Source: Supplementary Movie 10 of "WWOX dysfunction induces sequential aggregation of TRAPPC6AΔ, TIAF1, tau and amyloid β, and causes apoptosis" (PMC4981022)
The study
The authors use cultured cells, mouse tissue and human brain samples to study TPC6AΔ, a shortened form of the vesicle-trafficking protein TRAPPC6A, and its relation to the protein WWOX. They follow fluorescently tagged proteins by time-lapse microscopy under different treatments.

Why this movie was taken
It most likely belongs to a test of a mitochondrial drug. COS7 cells (monkey kidney fibroblasts) transiently overexpress ECFP-TPC6AΔ (blue) and are treated with CCCP, a mitochondrial uncoupler. Mitochondria were also stained with MitoTracker Red, but the frames supplied show only blue. The paper numbers its movies inconsistently: the main text would instead make this a movie of cells expressing TPC6AΔ and the SDR/D3 part of WWOX, treated with TGF-β1; blue could then be either protein. Single panel; 66 frames, about 10 min apart; printed clock (min:s) from 00:29 to 660:29, about 11 h. When the treatment was added relative to the clock is not stated. Scale bar 20 µm.

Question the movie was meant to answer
Do the distribution of the blue-tagged protein and the appearance of the cells change over time under treatment, and if so how and when?

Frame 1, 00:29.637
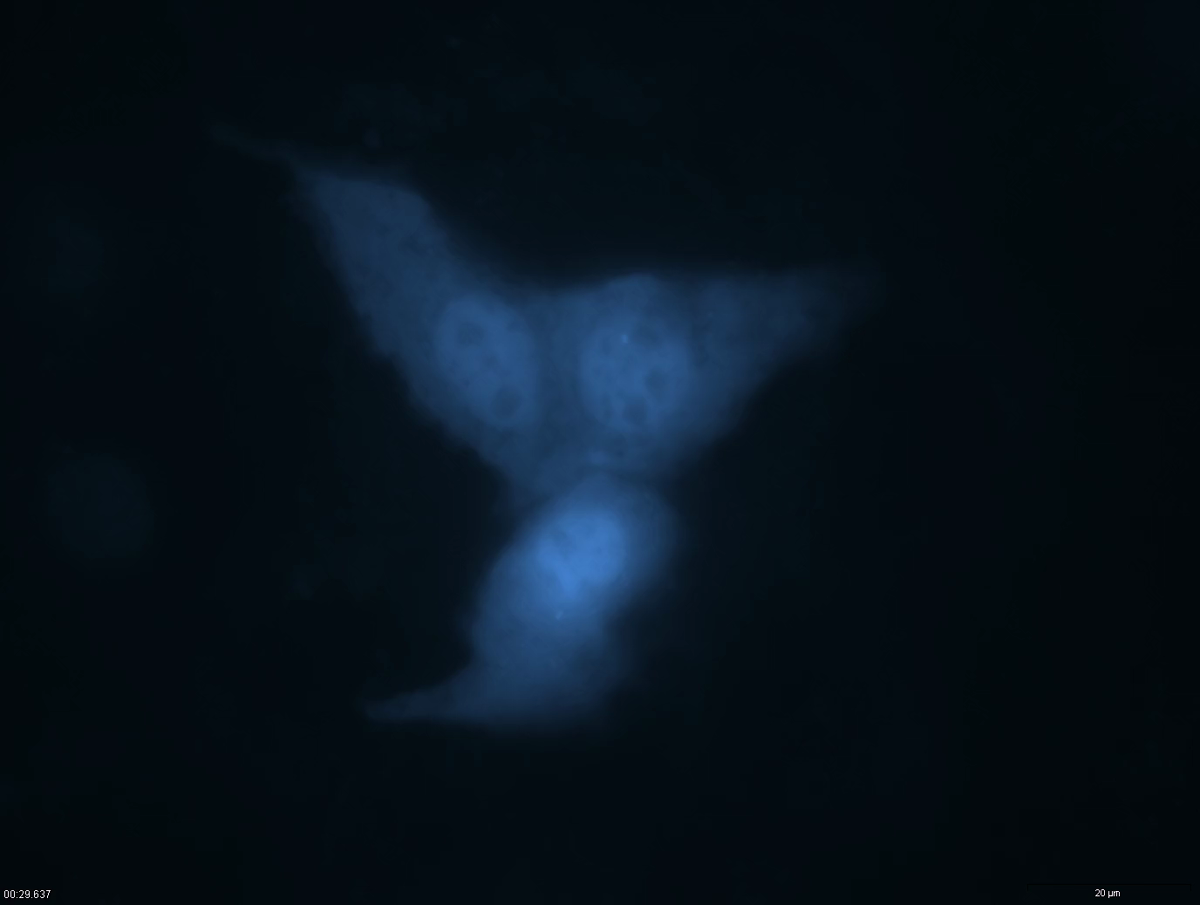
COS7 fibroblasts here carry a transiently expressed ECFP fusion, very probably TPC6AΔ: the paper's next movie is this same field with MitoTracker added, which fits the CCCP experiment better than the WWOX SDR/D3 one. Full-length TRAPPC6A is known as a subunit of TRAPP complexes, which activate Rab GTPases and help tether vesicles travelling between ER and Golgi; the shortened form has been reported to aggregate (PMC4414138). CCCP carries protons across the inner mitochondrial membrane, collapsing the potential that drives ATP synthesis and protein import. The test is whether this stress relocates or clumps the protein, or harms the cells.

At this point the expressing cells look healthy and the protein is mostly soluble. It fills cytoplasm and nucleus evenly, is somewhat stronger over the nuclei (partly, perhaps, because cells are thickest there), and is excluded from dark round patches that are probably nucleoli. Only a few tiny bright specks hint at local concentration, and no mitochondrial or Golgi-like pattern stands out. Two intact nuclei sit in the upper spread mass, either two touching cells or one binucleate cell; the lower cell is brighter, probably through higher expression and a more rounded, thicker body. Tapered extensions suggest that all remain attached. The MitoTracker overlay shows that they are packed among many neighbours that express little or none. Whether treatment has begun is unknown.

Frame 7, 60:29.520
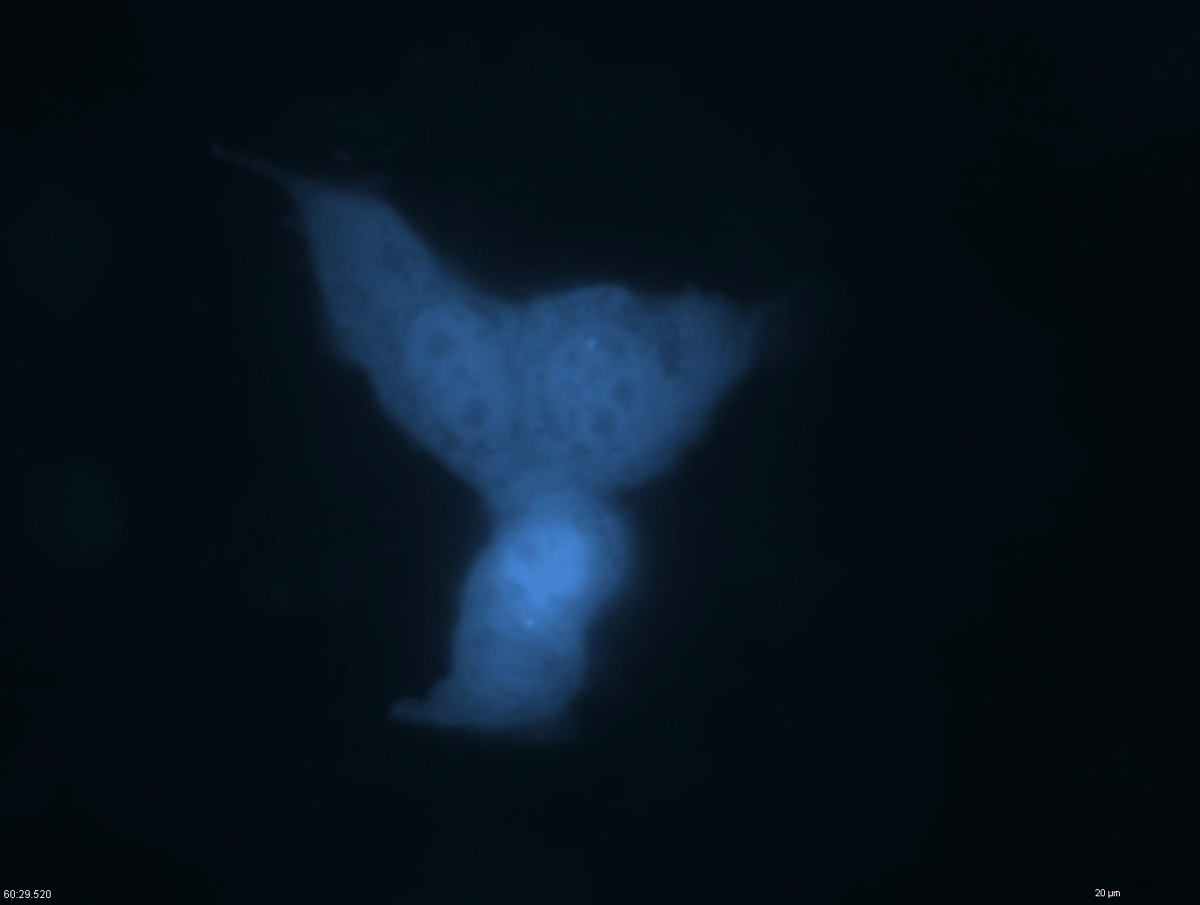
The three cells are slowly drawing in their edges and becoming more compact, while the tagged protein stays largely soluble. The right-hand upper cell pulls back its broad extension progressively over the hour, and the lower cell shortens its tail and narrows; the upper left cell keeps its thin, apparently anchored process. Actomyosin contraction with weakening adhesion could do this. Energy stress from CCCP is one possible trigger: in the paper's overlay of this field, MitoTracker fades steeply over this hour in expressing and neighbouring cells alike, as loss of mitochondrial potential would cause, but so would bleaching. Ordinary motility or light stress could also produce the retraction.

The cytoplasm brightens until the upper nuclei barely stand out. Those nuclei brighten slightly too, so the cell bodies have probably thickened rather than exported protein. The cells' total signal rises by about a sixth, which thickening alone should not do, so continued synthesis may contribute. Nucleoli remain excluded and the nuclei intact. The specks over the right nucleus and in the lower cell persist without multiplying, so there is no clear aggregation. The small dark holes in the upper left cell's cytoplasm match MitoTracker-stained spots in the overlay, so the protein is kept out of mitochondria rather than targeted to them. A thin dark seam between the upper nuclei now favours two touching cells over one binucleate cell.

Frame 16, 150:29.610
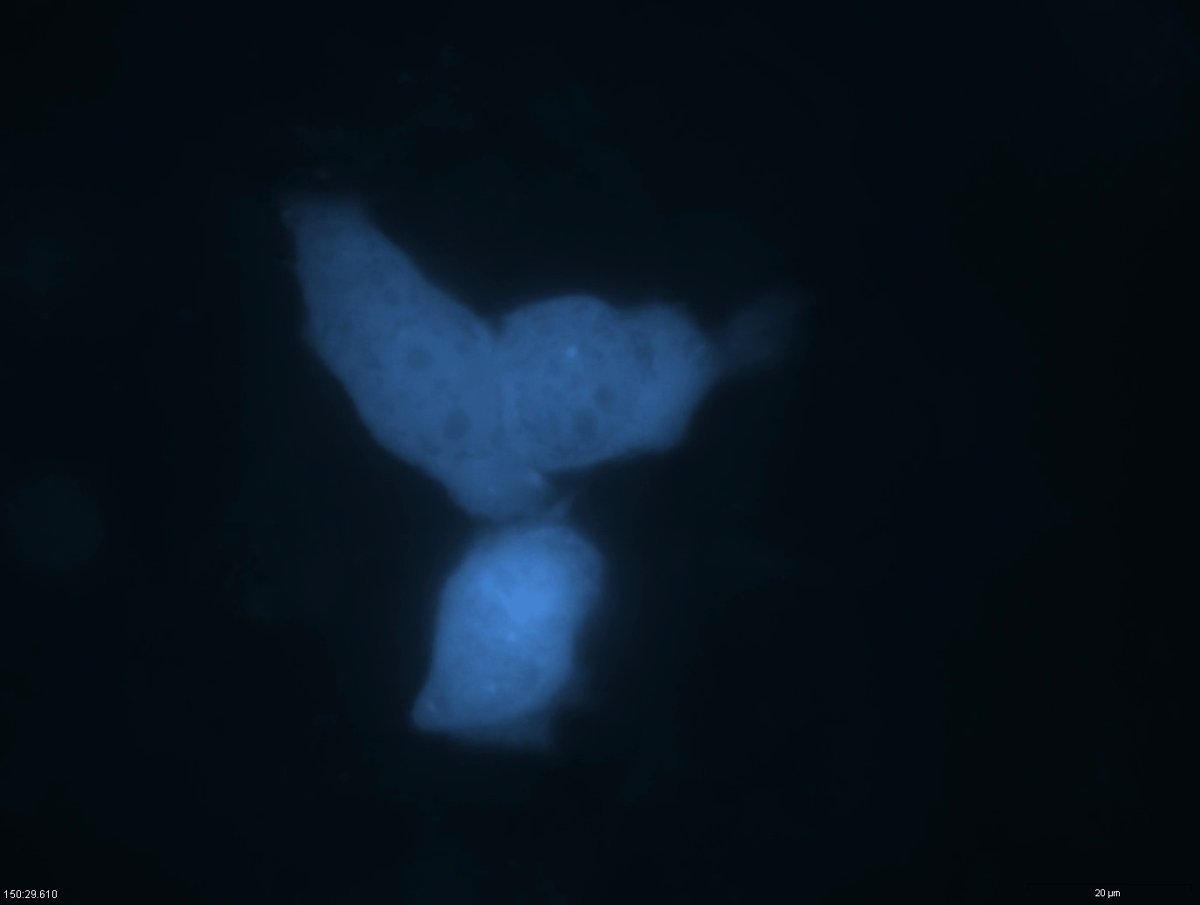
The cells continue to contract, and their contacts are now giving way. The lower cell pulls away from the upper pair gradually, over roughly the last 50 minutes: the broad junction narrows, then opens into a gap crossed only by a thin wisp, probably a retraction fibre or a remnant of membrane. The upper left cell loses its long process early in the interval and ends bluntly, so that anchor has probably let go. The right cell rounds up around its nucleus but keeps a faint, thin extension, so it has not simply withdrawn on all sides. Its deepening cleft with the left cell strengthens the two-cell reading.

Contractile tension overcoming weakened adhesions would explain this. CCCP stress is possible, but motility or light damage remain alternatives.

The tagged protein stays mostly diffuse, and nucleoli are still visible in the upper cells. The lower cell's nucleus blends further into its cytoplasm, consistent with thickening. The few specks persist without widespread aggregation, and there is no blebbing or nuclear fragmentation to indicate death.

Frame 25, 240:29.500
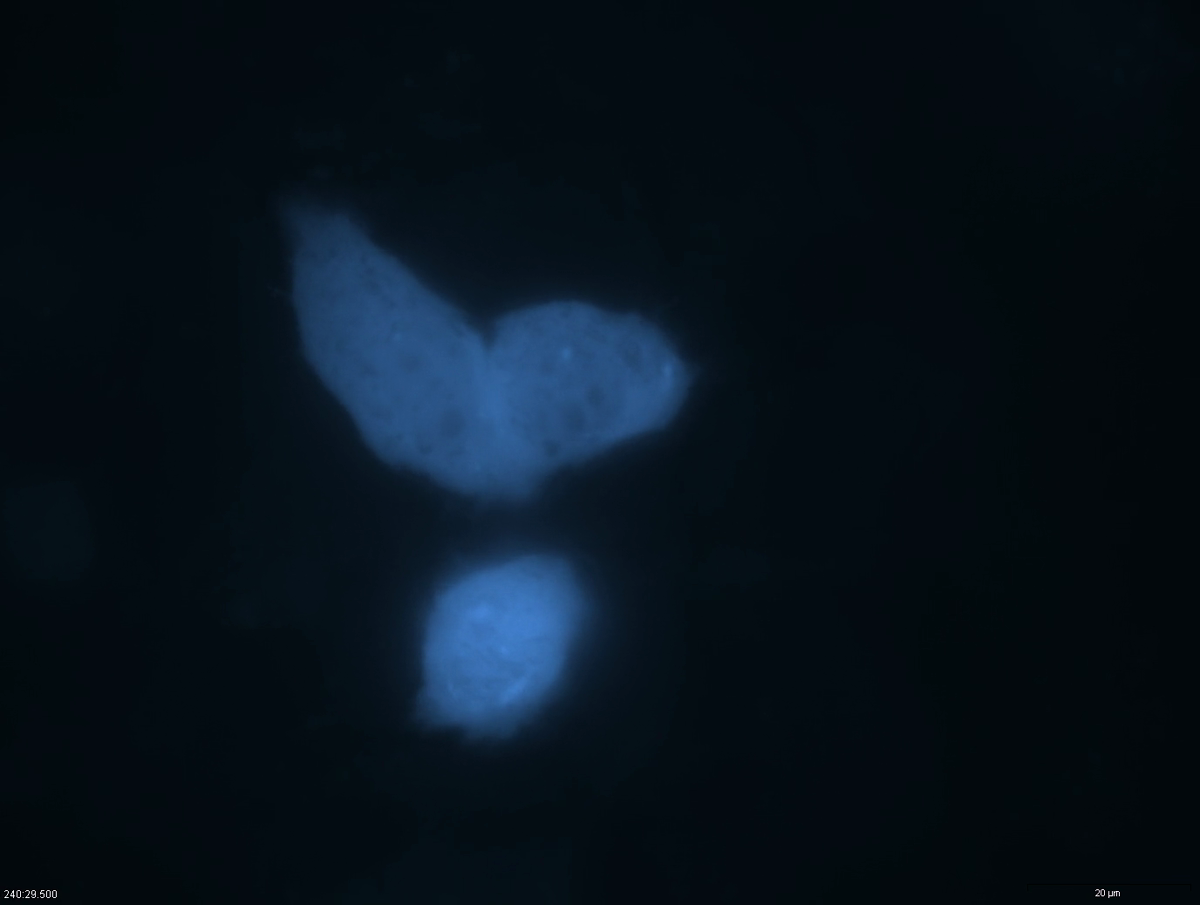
The cells finish separating and keep contracting, while the tagged protein remains mostly diffuse. The wisp between the lower cell and the upper pair thins and is gone by about 200 min; both sides then draw back, widening the gap. The right cell reels in its faint extension steadily, leaving only a short point, so its last long anchor has probably released. The lower cell becomes smaller and rounder, but the upper left cell hardly changes, so the response is uneven. The upper pair stays joined; a brighter band now blurs the seam, probably where thickened edges press together or overlap.

Brighter streaks appear in the lower cell from about 200 min and at the right cell's tip by 240 min. These could be local protein accumulation, but folds in contracting cytoplasm fit equally well. The older speck persists, and nucleoli remain visible in the upper cells. Slow retraction without blebbing or loss of soluble protein argues against membrane rupture so far, but does not identify CCCP as the cause.

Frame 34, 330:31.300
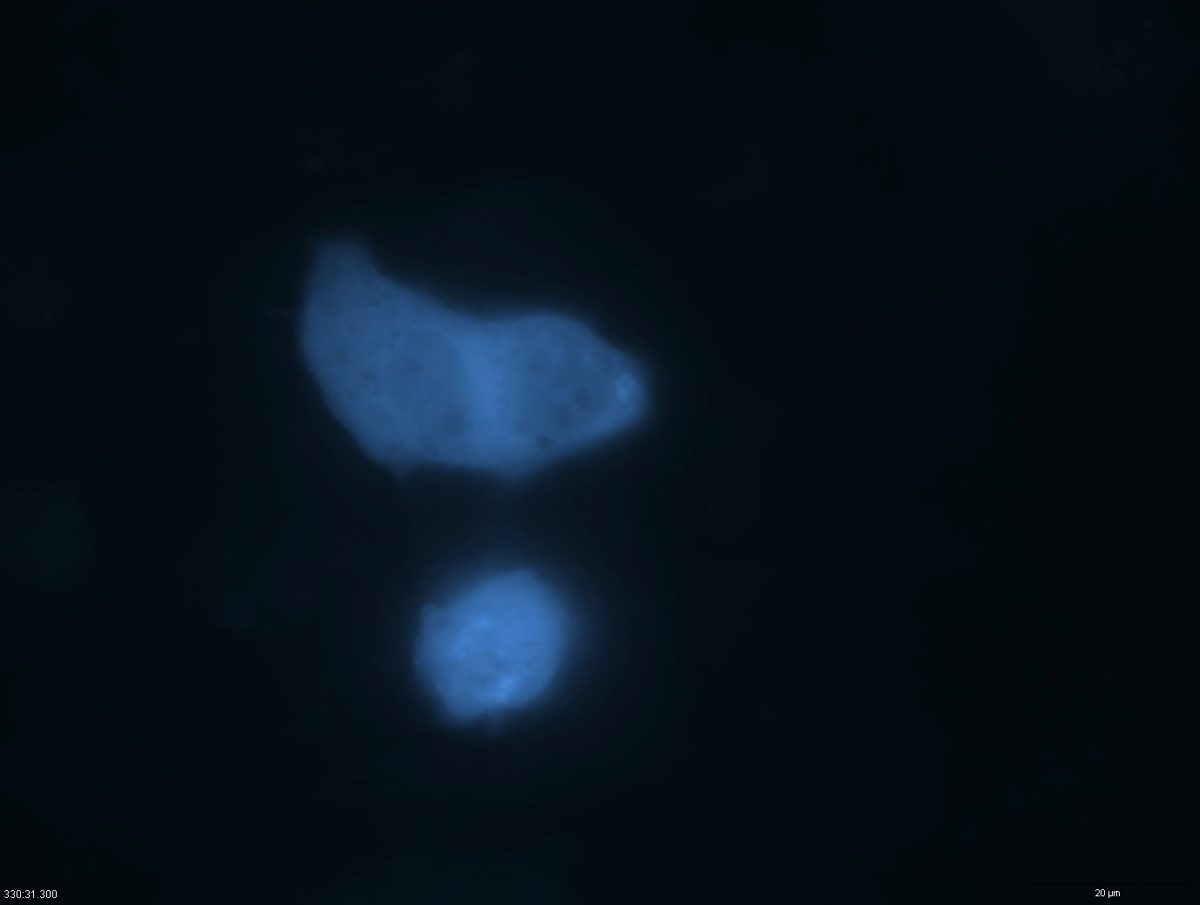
The upper pair now contracts as one unit, and the tagged protein begins to look locally concentrated. The upper left cell, nearly static before, draws in its frayed end, leaving a small point on its lower edge, probably a lingering adhesion. The cleft between the pair fills in gradually as the right cell's tip retreats. The outline is now smooth, with a continuous bright band between the two nuclei, but the seam seen earlier still makes two tightly pressed cells the better reading than one binucleate cell.

Both nuclei now look dim beside that band, mainly because the band has brightened. The left nucleus holds its signal and the right one dips only slightly, so thicker cytoplasm explains most of the contrast and nuclear export is not needed. The right tip's bright patch persists and becomes more clustered, favouring local protein accumulation over a passing fold, but crowded membranes at a retracting edge could do the same. The older nuclear speck fades late, perhaps by leaving focus.

The lower cell loses its ragged tail and rounds further, keeping its bright patches. No blebbing or nuclear fragmentation appears yet. The paper's MitoTracker overlay shows that two neighbours without detectable ECFP, just beyond the upper pair, also shrink strongly over this interval, one to about half its area. The retraction is therefore not confined to expressing cells, which points to a stress shared by the field, such as drug or light.

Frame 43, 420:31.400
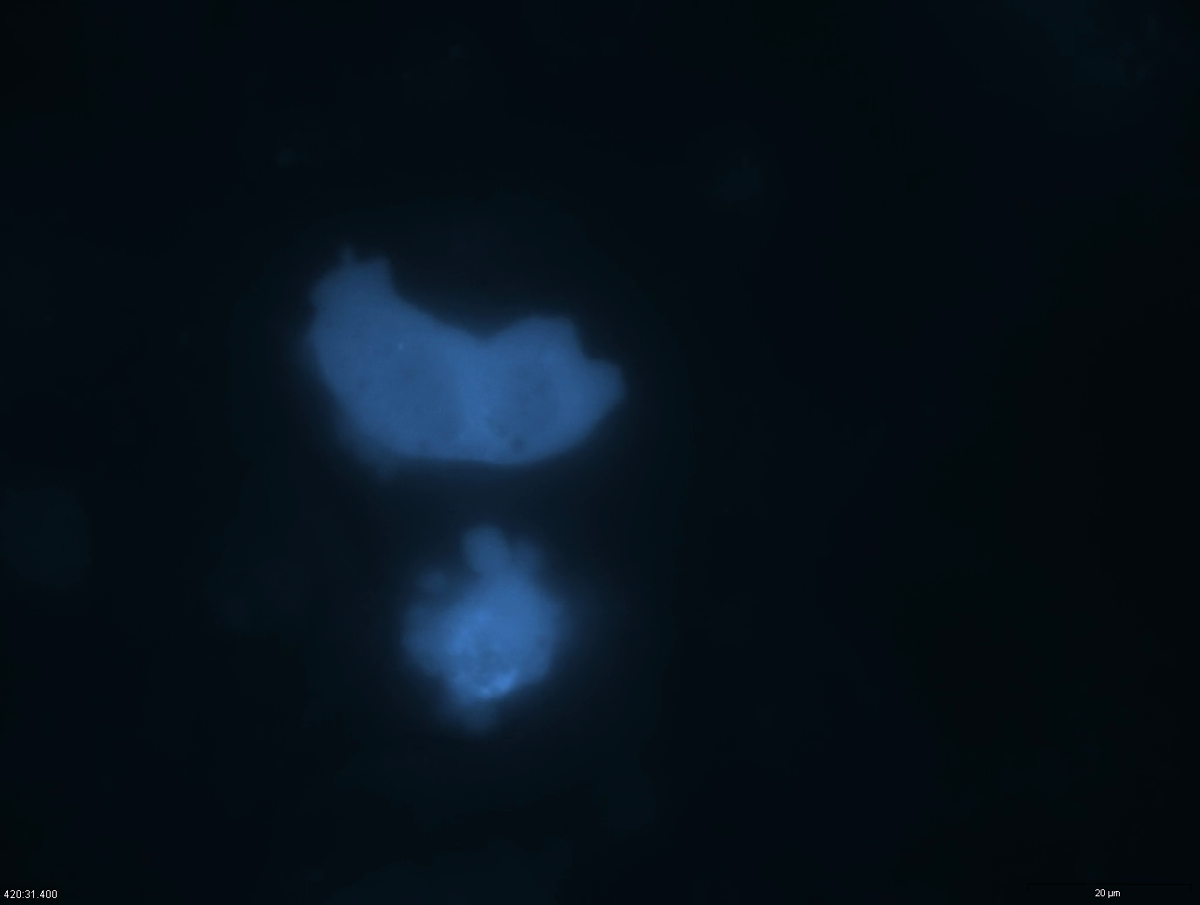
The lower cell has gone from slow contraction to blebbing. A lobe pushes out of its left side from about 350 min and lingers. Then, from about 400 min, rounded lobes appear quickly at its top and lower edge, and by now they surround much of the cell. Actomyosin pressure probably drives cytoplasm out where the membrane has come away from a weakened cortex. In apoptosis, caspase-cleaved ROCK1 drives this (PMC8087448), but stress or light damage can too. The blebs fill with tagged protein, so much of it is still mobile and the membrane has not lost its contents. The bright patches stay at the lower edge, but nuclear fragmentation cannot be judged.

The upper pair follows late: from about 400 min small knobs begin to roughen its ends, perhaps early blebs. The right tip's bright patch fades steadily, which weakens my earlier reading of local accumulation and fits crowded membrane or a passing cluster better. The band between the nuclei also softens, while both nuclei remain intact and keep their signal. The right nuclear speck returned briefly, supporting a focus effect.

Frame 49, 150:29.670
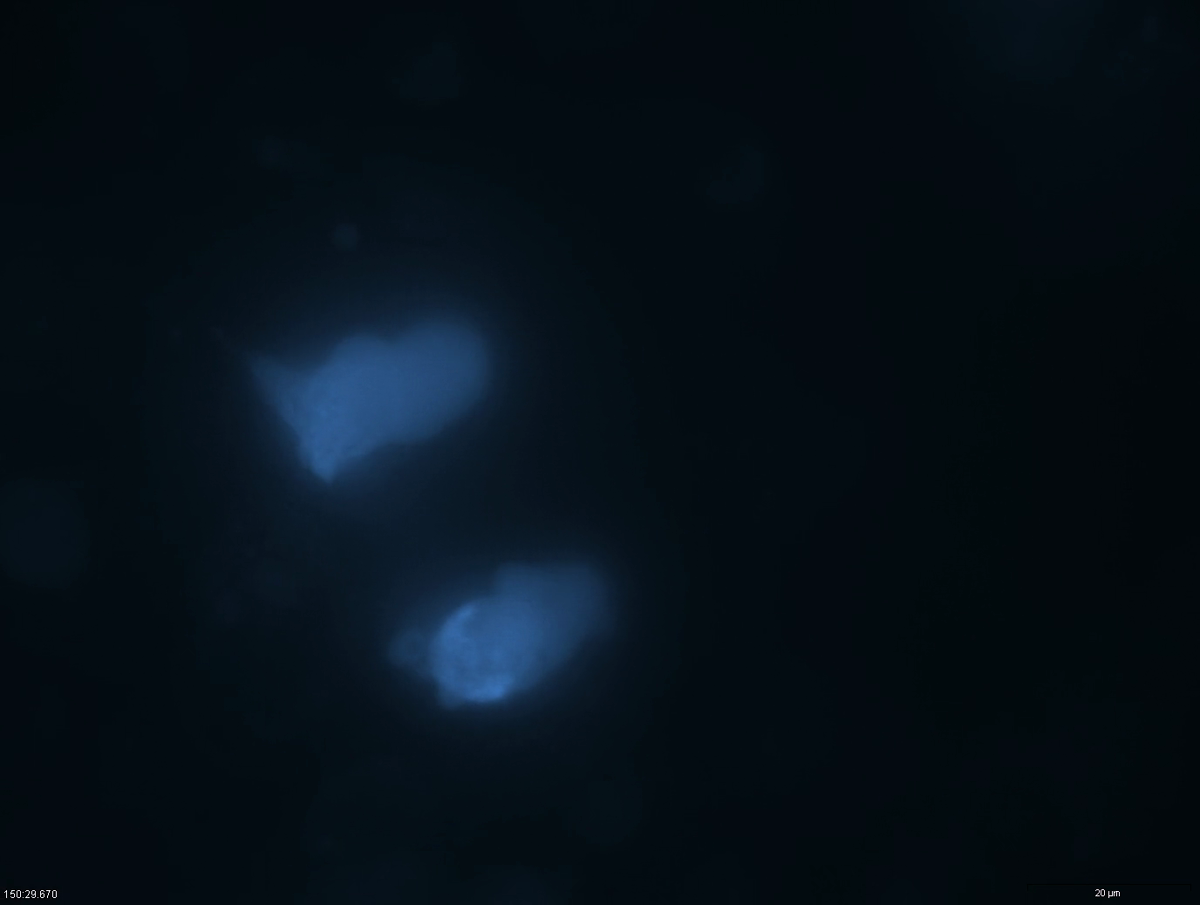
The upper pair now joins the lower cell in vigorous blebbing, then collapses into a compact mass. The clock restarts just after the last note and steps by about 30 minutes, so this covers roughly two and a half hours of a second recording. Its first frame barely differs from the last, so the pause was probably short. If treatment was added then, blebbing preceded it.

Large lobes already bulge from the pair's left end by 30 min and from both ends by 60 min; by 120 min the left one is gone and that side is drawn into points, probably the last adhesions. The lower cell's top bleb swells into a broad, dimmer lobe, partly out of focus. Cortical tension on a weakened cortex still fits, but half-hourly frames cannot follow single blebs.

Tagged protein fills the lobes, so bulk leakage is unlikely. In the paper's overlay of this field the lobes carry little MitoTracker, so they are mostly organelle-poor cytosol, while mitochondria stay in the pointed end and the lower cell's core. The lower cell's bright rim sharpens, through accumulation or crumpled membrane. The upper nuclei are no longer distinguishable; thickening and defocus prevent judging whether they are intact.

